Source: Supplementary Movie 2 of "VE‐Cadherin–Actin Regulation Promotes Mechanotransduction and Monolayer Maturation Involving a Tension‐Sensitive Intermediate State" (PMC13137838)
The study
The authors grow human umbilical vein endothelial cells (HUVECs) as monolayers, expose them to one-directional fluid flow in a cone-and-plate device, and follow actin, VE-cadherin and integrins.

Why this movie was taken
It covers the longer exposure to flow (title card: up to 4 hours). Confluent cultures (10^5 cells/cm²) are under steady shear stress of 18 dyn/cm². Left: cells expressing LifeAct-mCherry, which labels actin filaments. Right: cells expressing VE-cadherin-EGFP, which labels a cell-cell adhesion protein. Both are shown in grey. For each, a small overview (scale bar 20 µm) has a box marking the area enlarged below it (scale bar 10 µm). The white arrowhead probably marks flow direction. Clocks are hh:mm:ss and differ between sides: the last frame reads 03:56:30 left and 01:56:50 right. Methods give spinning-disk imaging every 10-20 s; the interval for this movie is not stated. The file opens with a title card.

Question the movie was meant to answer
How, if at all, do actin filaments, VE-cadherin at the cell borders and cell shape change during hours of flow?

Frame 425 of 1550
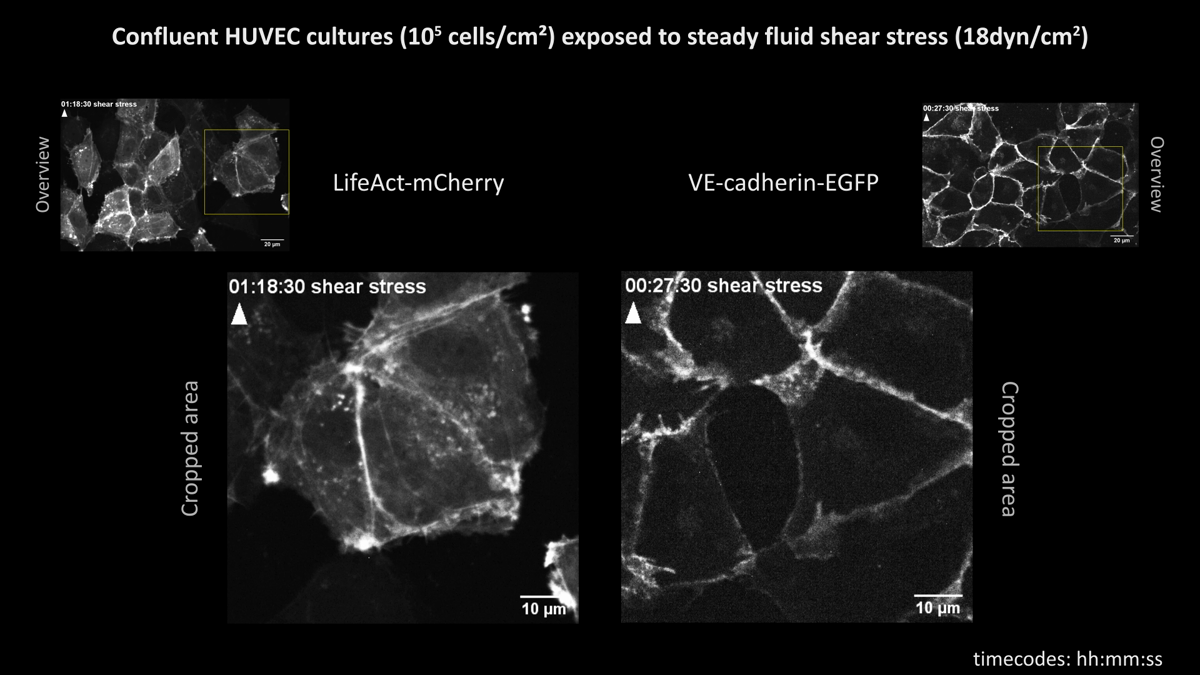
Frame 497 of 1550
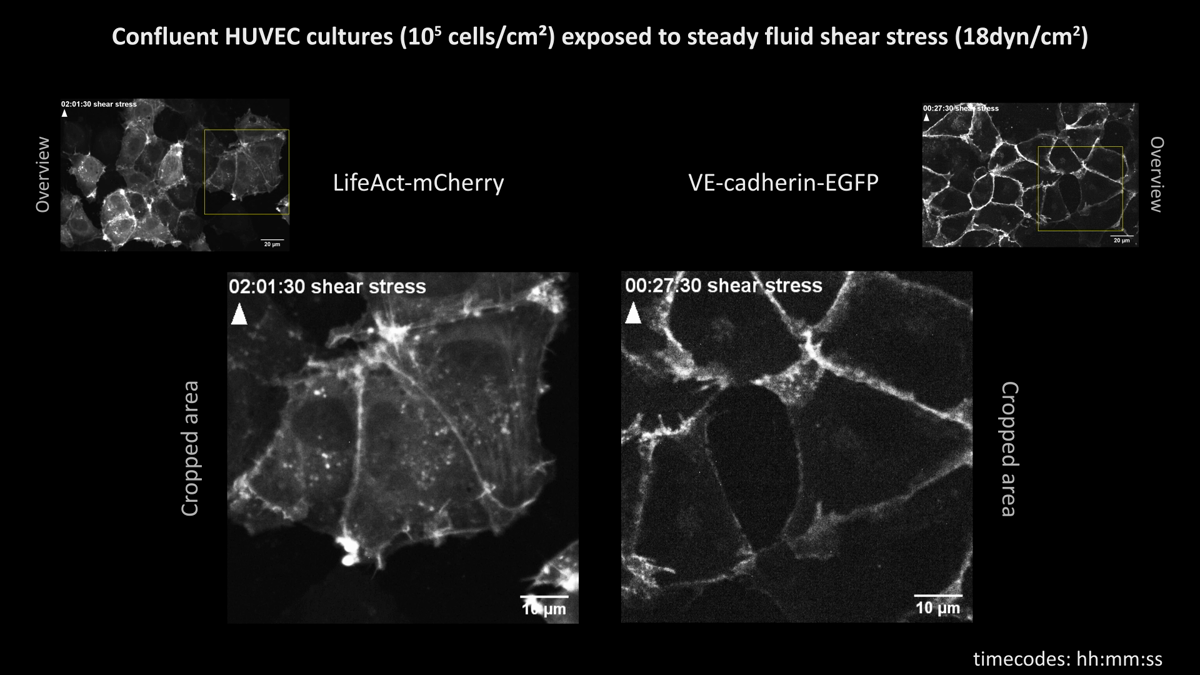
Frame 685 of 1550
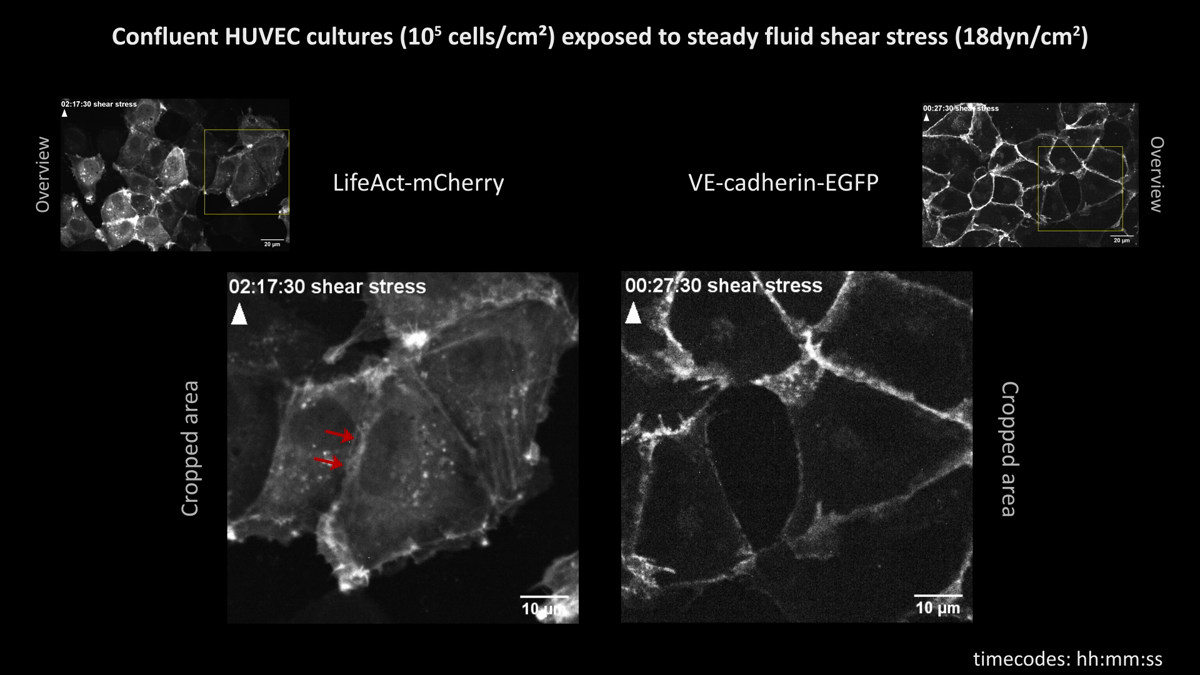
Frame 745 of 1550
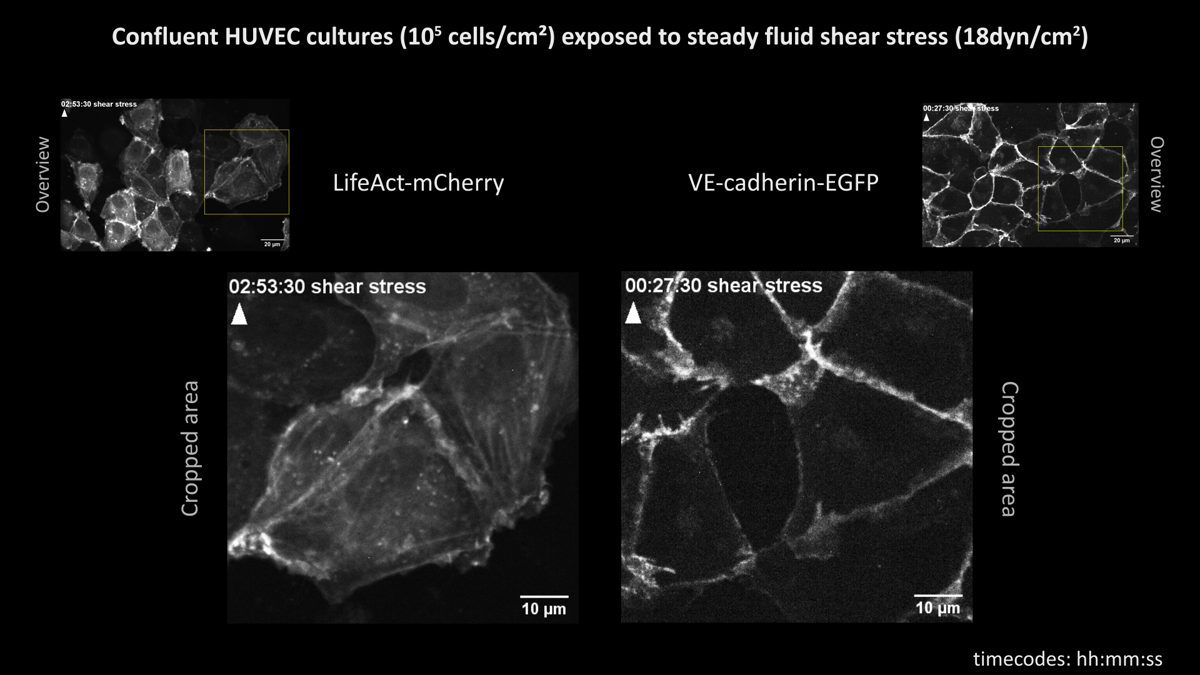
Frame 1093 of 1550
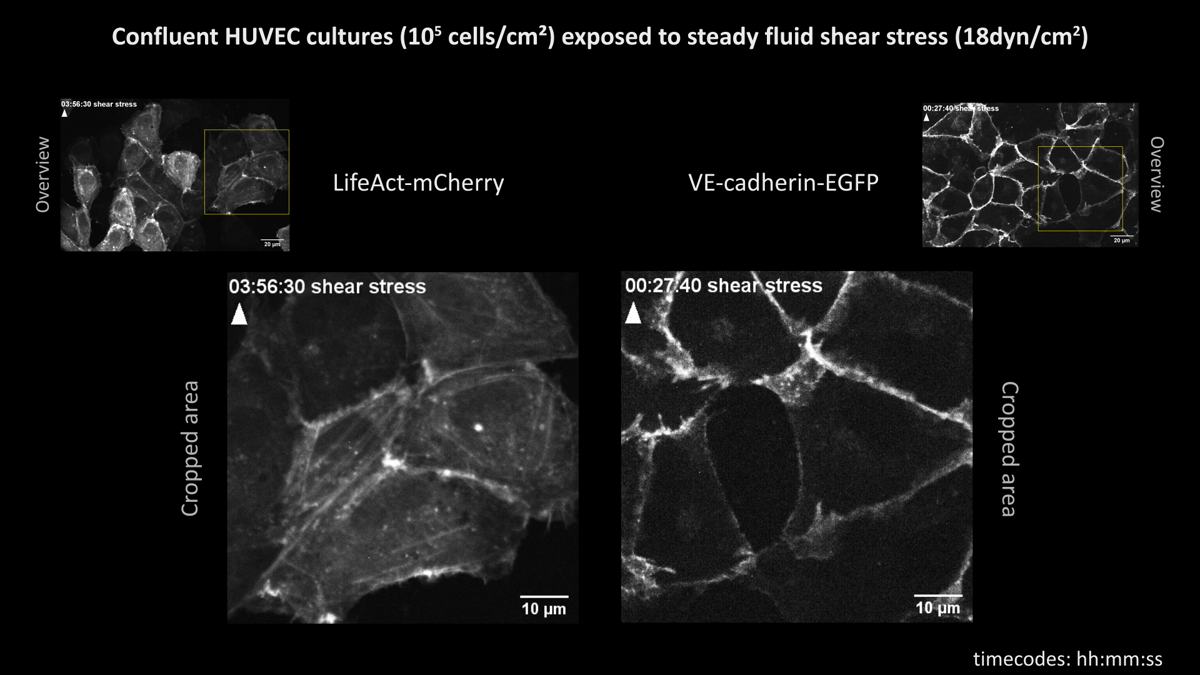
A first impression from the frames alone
The middle cell shortens along the flow axis and becomes transversely wide. Seen: between about 02:53 and 03:56 the middle cell's apex comes down toward its base. Its apex-to-base height falls from roughly 40 µm to roughly 25 µm, judged by eye against the scale bar, while the cell spreads sideways. The notes say it 'widens' but do not stress that this is opposite to the elongation expected under sustained flow. Inference: the two neighbours that meet above it press down its apex, or their oblique stress fibres pull it sideways. Local neighbour mechanics would then outweigh the flow cue at this stage. Limits: one cell, no static control, and part of the cell leaves the crop.

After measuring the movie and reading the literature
One cell of nine turns crosswise under flow
In a flow-exposed sheet of human vessel-lining cells, one of nine traced cells briefly lined up with the flow and then became wider across it than along it, while two clearly stretched along the flow and six showed no clear change, which fits a local rearrangement in a sheet that is still poorly ordered.

No static series covers these hours, no force was measured, and this is one event in one of nine traced cells. Its cause is therefore untested.

What is seen is solid. Endothelial sheets under steady flow are expected to lengthen along it over hours. The middle cell of this cluster did the opposite: between 02:53 and 03:56 its apex-to-base height fell from 39.4 to 24.4 µm, its transverse width grew from 44.5 to 54.4 µm, and its long axis ended 71° from flow. Traced area also fell by about 18%. Only a small tip reaches the crop edge.

The longer history changes the reading. The cell began oblique, came close to the flow axis at 02:07-02:16 with a modest aspect ratio near 1.3, and was turning again by 02:26. It lost a weak, brief alignment; it did not reverse an established elongation.

The change was not shared. Of eight other cells traced over the same interval, two clearly stretched along flow, six did not change beyond tracing error, and none clearly turned crosswise. This count rules against a field-wide crosswise response, but gives only weak support for a field-wide response along flow.

The first reader's cause is partly supported. The flanking cells do meet above the apex, but at about 03:18, after about 8.8 of 16.7 µm of the descent, beneath a dark gap that may hold an unlabelled cell. Their visible closing did not start it. Oblique cables on the left flank appear at the right time, so pulling is plausible and untested. My best account, inferred, is local rearrangement: the cell spreads at its lower left, withdraws its apex, and contacts are exchanged. Motility unrelated to flow remains fully open; the other two movies are too short.

The source paper shows this cluster in Figure 4b up to 166 min, with lamellipodia and a transverse base fibre marked, and stops before the main descent. Its population curves rise, yet its orientation measure at the same shear is still only about 0.2 at the end of Figure 6i. A crosswise cell at this stage is thus expected.

Published work agrees. At 15 dyn/cm², active motion opposes flow order and small fields vary widely. Whole sheets turn perpendicular at 8 Pa, not at 1.4 Pa. What is left as new is only the sequence in this one cell, which I did not find in print. The useful next test is signed elongation of every cell, with and without flow, timed against neighbour exchanges.

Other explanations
Overlapping causes, so the figures do not sum to 1.
1. The two upper neighbours meet and press the apex down (first reader). As initiator about 10%: about 8.8 of 16.7 µm of descent came before they touched, beneath a dark gap. The gap could hold an unlabelled cell. Pressing in the later half is possible.
2. Pull by oblique stress fibres. A bright oblique cable on the left border and parallel fibres in the left neighbour appear at 02:44-02:53. About 35% as a contributor; untested.
3. Ordinary HUVEC motility that would occur without flow. About 45%, compatible with the best account; needs a static series.
4. Flow-driven perpendicular alignment of the sheet. About 3%: 1 of 9 cells only; published perpendicular alignment at 8 Pa, parallel at 1.4 Pa; here 1.8 Pa.
5. Return of the rounded intermediate state. About 3%: that state is at about 20 min with lower aspect ratio; this cell's aspect ratio rises and it has fibres.
6. Cropping, drift or focus. About 3%.

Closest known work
Nearest: PMC12518141 (opened, passages). Endothelial layers at 15 dyn/cm²; active motion and cell-cell interaction oppose flow alignment, small fields vary widely, and a population misalignment phase runs from about 10 to 29 h. Same: temporary loss of alignment under constant flow. Differs: here hours 2.5-4, one cell, before that phase. Left as new: only the single-cell sequence (brief weak alignment, apex withdrawal, then neighbours joining).
PMC9165505 (opened, passages): sheets parallel at 1.4 Pa, perpendicular at 8 Pa, with traction and intercellular stress peaks. Same: crosswise cells and sheet mechanics. Differs: collective, higher stress.
PMC7815704 (opened, passages): review of JAIL by the same group. Same: border remodelling mechanism. Differs: no such cell.
Not opened, abstract openings only: PMC7005002 (lymphatic cells perpendicular at maximum shear), PMC6119192 (junction-based lamellipodia drive rearrangements in zebrafish), PMC7291788 (review: cells change neighbours and shape under flow).

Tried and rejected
First draft used two easily traced cells as the comparison; extended to eight, which weakened it: only 2 of 8 clearly elongated along flow, 6 of 8 unclear, and 2 of those 6 moved slightly the other way (A, G).
VE-cadherin watershed: 15-19 regions per frame to 01:56, poor in the dim right part; mean signed elongation was negative in every frame (-0.27 to -0.02, standard errors about 0.12-0.16), i.e. no sign of flow elongation and slightly transverse if anything. Not validated on a known aligned sheet, so not relied on either way.
The squeezing account as initiator was tested by event order and came out against it. Repeats in other movies could not be tested.

